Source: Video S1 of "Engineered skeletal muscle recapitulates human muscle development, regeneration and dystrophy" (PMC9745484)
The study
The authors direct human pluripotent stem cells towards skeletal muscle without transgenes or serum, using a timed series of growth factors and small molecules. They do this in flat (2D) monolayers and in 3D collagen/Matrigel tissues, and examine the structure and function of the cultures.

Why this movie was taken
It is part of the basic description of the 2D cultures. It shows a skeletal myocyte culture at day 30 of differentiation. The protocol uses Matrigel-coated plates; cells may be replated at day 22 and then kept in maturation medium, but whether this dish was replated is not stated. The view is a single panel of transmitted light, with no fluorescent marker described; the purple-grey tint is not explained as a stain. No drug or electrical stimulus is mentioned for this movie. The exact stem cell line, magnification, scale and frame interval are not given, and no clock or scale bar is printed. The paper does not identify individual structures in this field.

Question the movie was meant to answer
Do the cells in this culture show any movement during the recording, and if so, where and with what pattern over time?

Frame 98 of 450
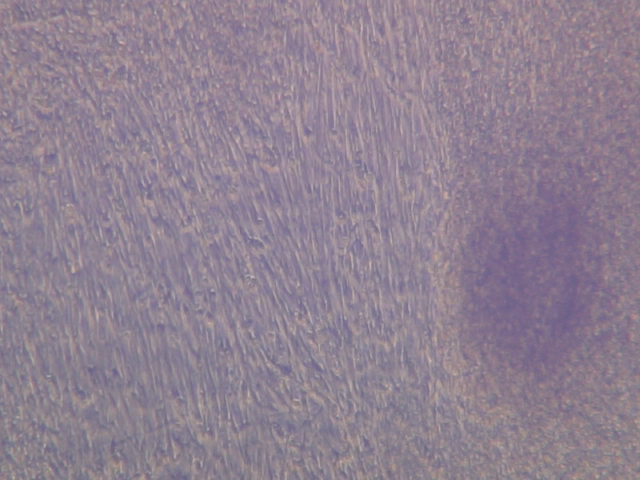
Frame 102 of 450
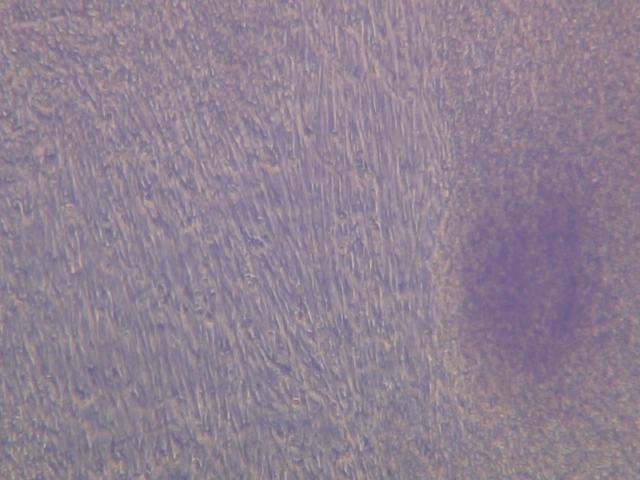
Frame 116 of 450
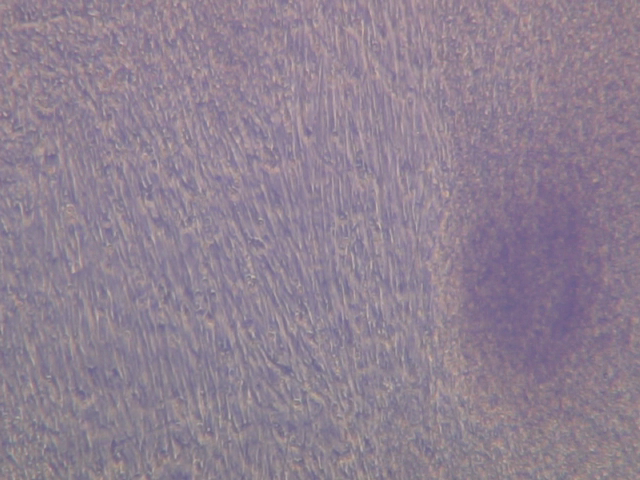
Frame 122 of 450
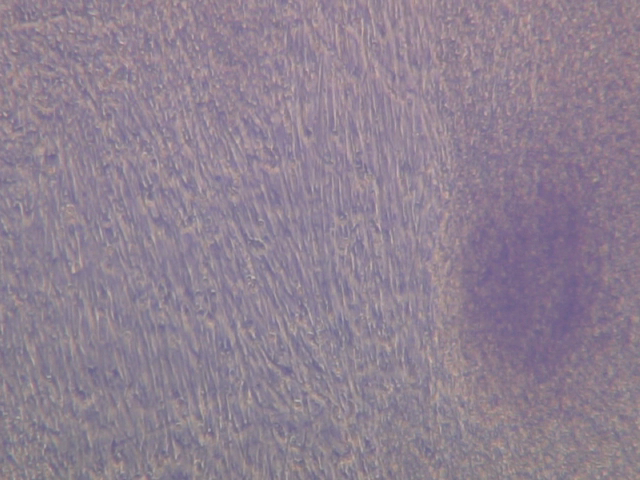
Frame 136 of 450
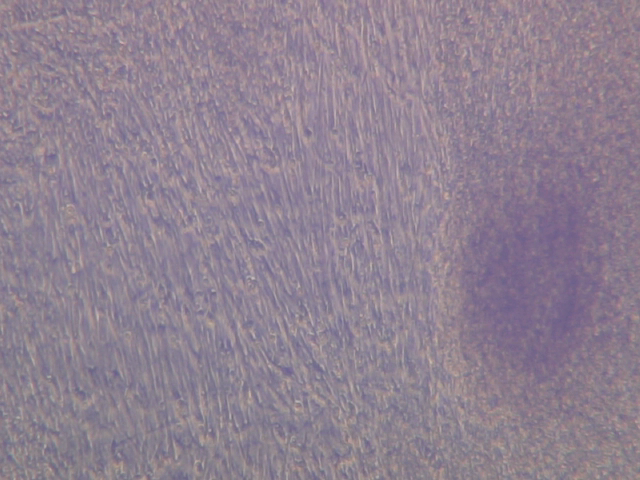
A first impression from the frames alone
Two near-identical sheet-wide contractions with no partial events between them. Frames: contractions begin near frames 96 and 386 with almost the same size, direction, order of spread, rise (about 10-12 frames) and half-release (about 12-13 frames), and no smaller shared pull is seen in between. Established: electrically separate myotubes would be expected to twitch at different times and with varying recruitment. Inference: a fixed group is recruited as a unit, by coupling between immature muscle cells, by a common (possibly neuronal) input, or because one dominant myotube drags a passive sheet. No stimulus is mentioned, which makes synchrony over most of the field worth explaining. Two events cannot establish all-or-none behaviour.

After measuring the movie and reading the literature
Human muscle sheet repeats the same twitch twice
In one dish, stem-cell-derived human muscle made two spontaneous contractions, about 290 frames apart, that matched closely in size, direction and order of spread, with no detectable partial twitch between them; what triggered them was not tested.

What is not known comes first: the movie has no blocker, calcium signal, scale or clock, so the cause of these contractions is untested, and two events cannot show all-or-none behaviour.

What is seen is clear. In one dish the day-30 human muscle sheet contracts twice, and 2 of 2 contractions nearly match. They start at frames 97 and 386, peak at 107 and 397 and half-release at 120 and 410, with median shifts of 1.62 and 1.59 px. Peak displacement maps correlate at 0.992. About 92% of the field moves by more than half a pixel. The order repeats: lower-left and centre first, the dense aggregate and far right about 3 frames later. The match is not perfect: the second event is 2-6% weaker in every sector and 44 of 578 blocks differ by more than 20%.

Between the events the sheet is quiet. Residual motion there stays at or below 0.103 px in the windows scanned, whereas injected local twitches of 0.3 px stood out. Smaller or single-cell twitches could be missed, and the noisy aggregate is weakly tested. Motion after frame 431 is a uniform dish shift. The contractions are not, since neighbouring strips slide in opposite directions.

Wide motion is not wide activation. One spatial pattern carries 95% of the movement, as it would if a few bundles tugged a stiff sheet. Several separate shortening bands speak against a single myotube, but do not exclude it. I think a shared electrical trigger is likelier, without being able to say whether neurons or direct muscle coupling supply it. Neurons are present in the authors' day-22 2D cultures, and a similar DAPT-treated culture stopped contracting under bungarotoxin and tetrodotoxin. Yet neuron-free rat myotubes also fire in near-synchrony.

The other movies are 3D rings. The ESM ring shows a similar isolated pair; the SMO ring shows a variable burst, which goes against a general rule.

The paper says the 2D cultures contract, and nothing was found on timing, spread or repeatability in the passages, figures 1-4, 7 and 8, or the supplement text. The nearest paper, PMC7349825, already reports contractile patches in such cultures. What remains new is a measured repeat, with n = 2. Recording many events with calcium imaging and separate blockers would decide the cause.

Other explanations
1. One dominant myotube or bundle, in or outside the field, drags a passive sheet (about 25%). For: one spatial mode holds 95% of the motion in both events; early tug and reversal at upper-left and smooth lag to the right. Against: several separate shortening bands, neighbouring strips moving in opposite directions. Displacement alone cannot exclude it.
2. Unreported pacing (about 3%). Against: captioned as spontaneous.
3. Cardiac-like contaminating cells (about 3%). Against: muscle-directed route; not tested.
4. Independent twitches coinciding by chance (about 2%). Against: same latency order in 2 of 2 events and no separate twitch of 0.3 px or more.
5. Dish bump, focus change or repeated footage (about 2%). Against: opposed local motion, slow recovery, no duplicates, 2-6% gain difference between events; the true dish shift after frame 431 looks uniform.

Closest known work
Nearest: PMC7349825 (opened): DAPT-treated human iPSC 2D muscle plus motor neurons; patches of contractile fibres from day 19-20; contraction blocked by bungarotoxin and TTX. Left as new here: a quantified event-to-event match of displacement and latency maps, n = 2 events in 1 dish. No map of spread was found in the passages read.
PMC5095645 (opened): neuron-free rat myotubes, apparently synchronous electrical bursts over 0.8 x 0.8 mm. Same: group activation. Differs: rat, electrical bursts, no motion map.
PMC4672046 (opened): human PSC neurons and contracting myotubes in one dish with end plates; no sheet-level repeat found.
PMC7064368 (opened): C2C12 strips with neurons show rhythmic spontaneous contraction; 3D.
PMC5760720 and PMC7712960 (opened): spontaneous or stimulus-locked myotube contraction; no spontaneous group repeat found in the passages.

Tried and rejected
Third contraction after frame 431: uniform dish shift. Brightness bump near frame 73 and spike at 301: no displacement above 0.14 px. Quiet-period peaks of 0.15-0.16 px: confined to the low-contrast aggregate in all windows, sheet maxima are 0.075-0.103 px. Unsmoothed divergence map: too noisy to locate active zones, smoothed strain used. First quiet-period script returned nothing, rewritten. Relaxation window, missing at first, now scanned. Conduction speed: not computable without scale and frame interval.

